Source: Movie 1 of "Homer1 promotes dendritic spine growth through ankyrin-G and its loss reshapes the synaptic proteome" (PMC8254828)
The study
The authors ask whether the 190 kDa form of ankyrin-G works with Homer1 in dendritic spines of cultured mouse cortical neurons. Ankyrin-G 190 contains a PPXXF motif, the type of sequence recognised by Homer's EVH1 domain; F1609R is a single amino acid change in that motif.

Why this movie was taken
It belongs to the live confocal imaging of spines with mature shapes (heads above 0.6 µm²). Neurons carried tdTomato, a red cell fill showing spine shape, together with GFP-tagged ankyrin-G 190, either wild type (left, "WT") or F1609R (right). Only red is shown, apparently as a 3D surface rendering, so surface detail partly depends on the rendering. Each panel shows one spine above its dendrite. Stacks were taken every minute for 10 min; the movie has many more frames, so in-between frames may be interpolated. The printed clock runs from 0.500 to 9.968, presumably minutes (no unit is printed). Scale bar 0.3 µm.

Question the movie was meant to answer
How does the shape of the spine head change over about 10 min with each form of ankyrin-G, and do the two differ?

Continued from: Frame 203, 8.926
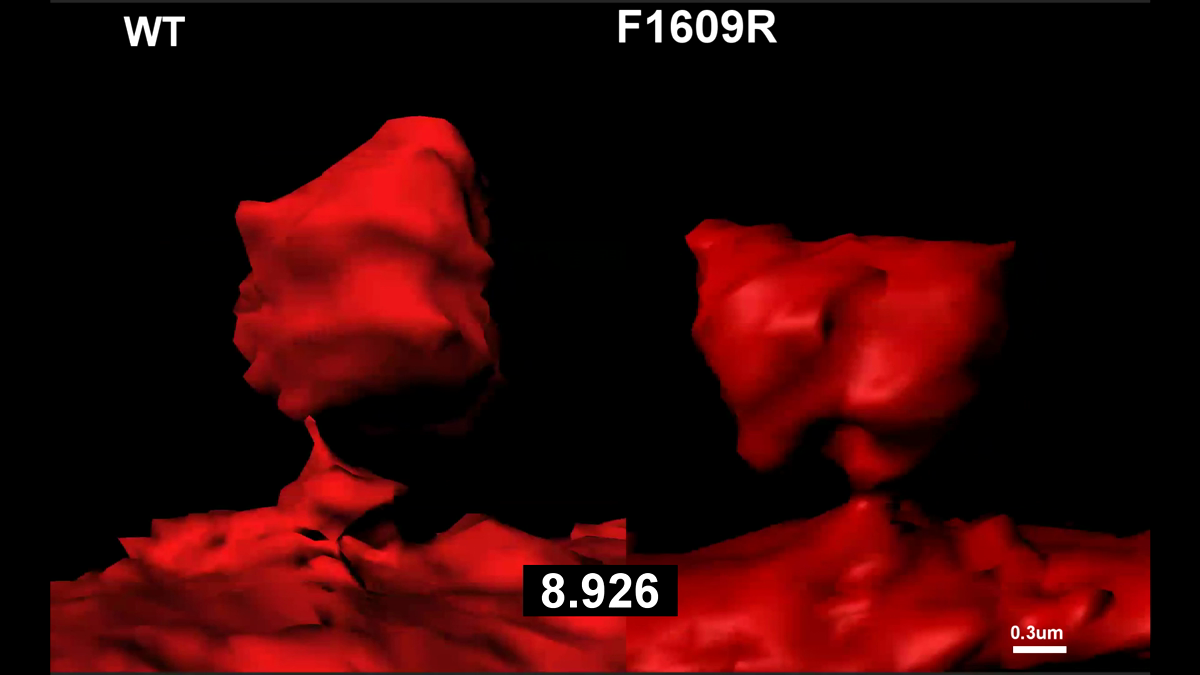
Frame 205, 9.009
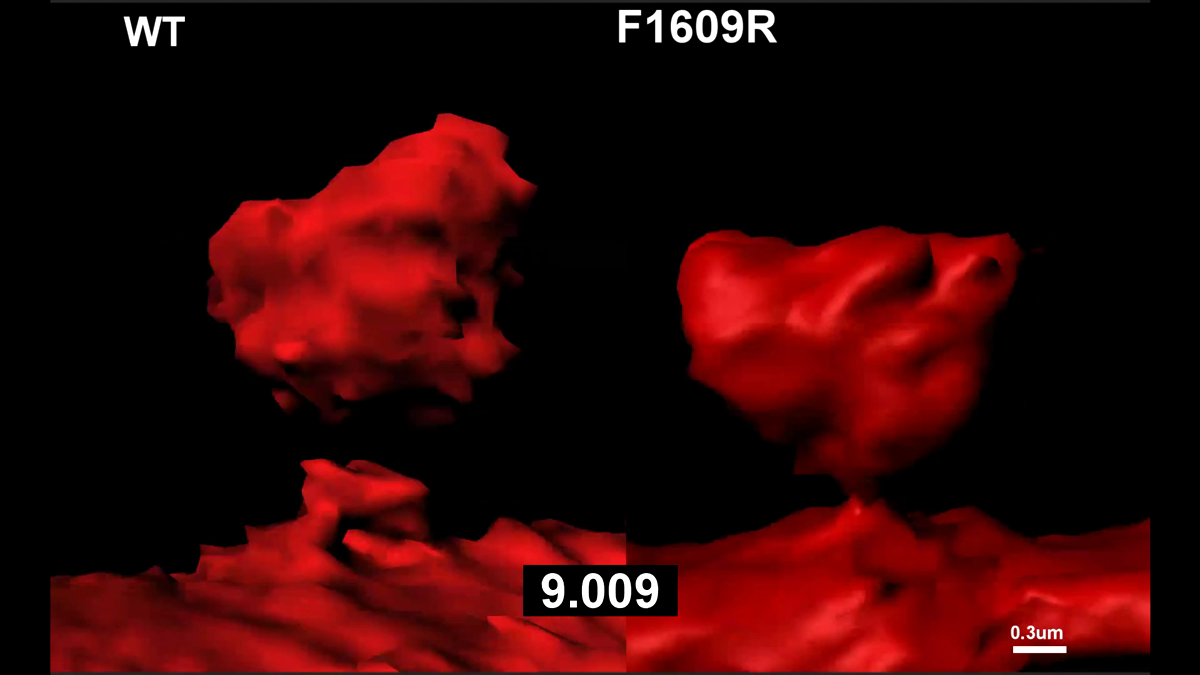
The wild-type spine widens its head again without regaining its size. Its near shoulder bulges outward by about 0.15 µm and the opposite upper side by about 0.2 µm, but its underside becomes ragged and recedes, so the head's outline encloses only about 4% more area than after the contraction. The crown peak stays equally tall but shifts sideways by roughly 0.2 µm. Actin support has therefore probably moved across the crown, with assembly on its leading side and loss behind, rather than one patch lasting three minutes.

The thread-like neck disappears, leaving a gap of about 0.2 µm above a blunt stump, the widest so far. The head still sits over the stump, and the neck returned after an earlier gap, so a neck too thin to render remains likelier than severing. The dendrite surface beside the stump also drops by about 0.2 µm on one side, so tilt or dim signal may contribute.

The F1609R head does not spread its lower lobe again; the lobe merges into a smooth taper as the notch fills. Its side bulges by up to 0.1 µm, while its broad top and pinched neck persist. The wild-type outline moves more in this ninth change, still in one spine per form.

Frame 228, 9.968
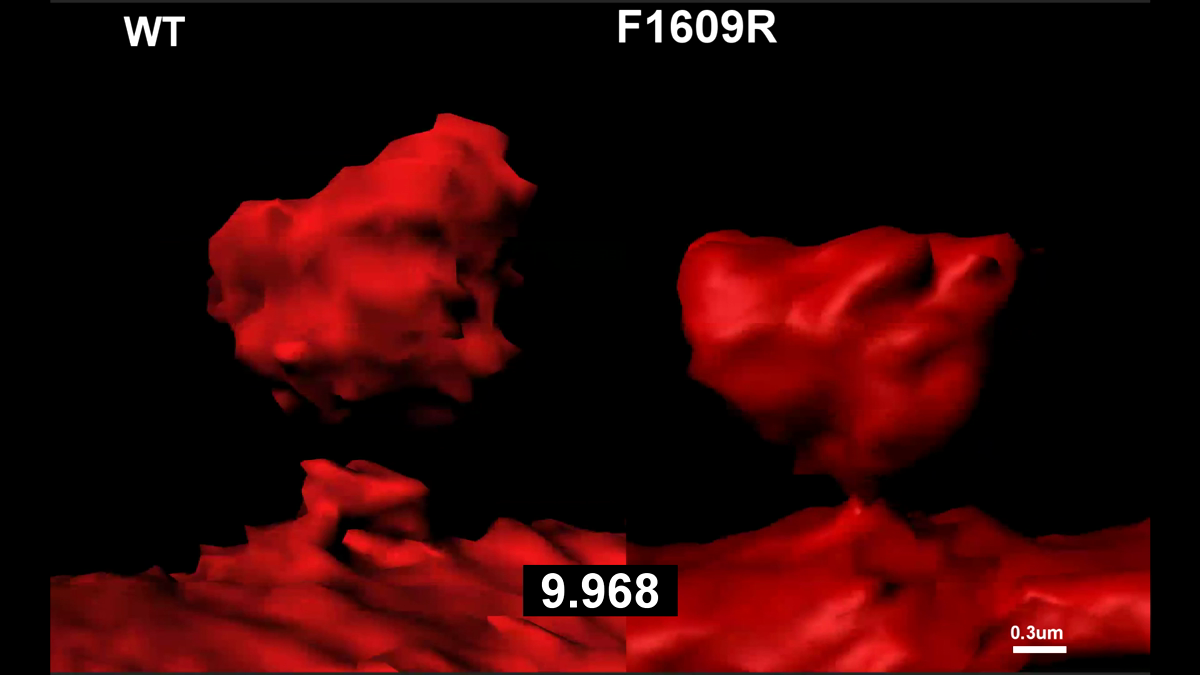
Neither spine visibly remodels over this last interval: the wild-type head keeps its displaced crown peak above the gap and stump, and the F1609R head keeps its broad top and pinched neck. This is almost certainly the tenth stack held to the end, so whether the wild-type neck would have reappeared stays unknown.

Across nine shape changes, the wild-type head raised, shifted and withdrew lobes, moving more in six; the two moved about equally in two and the mutant more in one. The wild-type head also ends about a quarter smaller in outline than in its first four stacks, the F1609R head about an eighth smaller. In both spines head area and neck width fall together, which dimming tdTomato could cause as readily as real shrinkage. Homer1 binding is known to maintain a stable ankyrin-G pool in the spine head [PMC9356056], so the wild-type head may keep more ankyrin-G coupled to its actin; but a stabilising scaffold would not obviously make a head more mobile. The dendrite edge, a rough control, shifts by 0.03–0.05 µm per step away from the spines and further beside the wild-type stump, close to the mutant head's average movement. One spine per form, without actin or Homer1 signal, cannot decide.

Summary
A mushroom spine's head is supported by branched actin that keeps turning over, so its edge can shift while the spine persists. Ankyrin-G 190 couples membrane proteins to the spectrin-actin skeleton, and Homer1 binding to its PPXXF motif is known to maintain a stable ankyrin-G pool in the head [PMC9356056]. Both spines start with heads about 2 µm wide and last to the end. Shape changes come at each clock unit from about 1.0 to 9.0, with unchanged holds between them, as expected of one stack per minute.

The wild-type head raises a peak and a lateral lobe (2.0), loses the peak (3.0), shifts sideways (4.0), rounds off (5.0), raises a new peak (6.0), contracts around it (8.0), then widens as the peak shifts sideways (9.0). Its neck thickens until 3.0, thins, and drops out of the rendering (6.0, 7.0, 9.0), returning as a thread at 8.0. The F1609R head keeps its broad, flat top while its corners, side and underside change, including a sideways point that lasts from 5.0 until 7.0. Local actin assembly and loss probably drive much of this, though actin was not imaged.

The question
The movie answers this partly. Both heads change shape repeatedly over 10 min, and both end smaller in outline than in their first four stacks, by about 25% (wild type) and 13% (F1609R). The wild-type head remodels across its crown and flanks, with displacements up to about 0.4 µm; the F1609R head moves mostly 0.1–0.2 µm, around a persistent flat top. The wild-type outline moves more at 1.0, 2.0, 3.0, 4.0, 6.0 and 9.0, though at 4.0 mainly by sliding sideways. The two are about equal at 5.0 and 8.0, and the mutant moves more at 7.0. Frames 2.920, 5.005, 7.007 and 9.968 show the contrast best.

So these two spines differ, with the wild-type head usually the more mobile. The dendrite edge sets a rough noise level: 0.03–0.05 µm per step away from the spines, and up to about 0.3 µm beside the wild-type stump. The mutant head's average outline movement (0.02–0.06 µm) barely exceeds it. With one spine per form and a rougher wild-type surface, the movie cannot attribute the difference to the mutation or to lost Homer1 binding.

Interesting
First, wild-type protrusions come and go separately: one peak lasts one stack, while a lateral lobe (2.0–4.0) and a later peak (6.0–8.0) last about two minutes. In other spines a handful of short-lived actin polymerisation foci push the membrane in changing directions [PMC7078677], which could explain this. I am moderately sure of the larger movements, less of their lifetimes. Imaging LifeAct with the cell fill every few seconds, with and without Arp2/3 inhibition, would test it.

Second, the wild-type neck widens from about 0.4 µm (0.500) to 0.6 µm (3.003), then thins to 0.2 µm (5.005) and a gap (6.006, 7.007, 9.968). Neck width is reported to be largely stable over hours [PMC7078677], and here it falls together with head area in both spines, so changing tdTomato brightness or threshold is a strong alternative. Real narrowing could isolate the head electrically and chemically. Confidence is low; STED imaging of a membrane label and photobleaching recovery in the head would separate these.

Third, the F1609R head keeps its flat top while its underside remodels. An attached axon terminal and postsynaptic density may brace that face, as spine models assume [PMC7078677]. This is a guess, since neither is labelled; imaging PSD-95 and a presynaptic marker in many spines of both forms would test it.

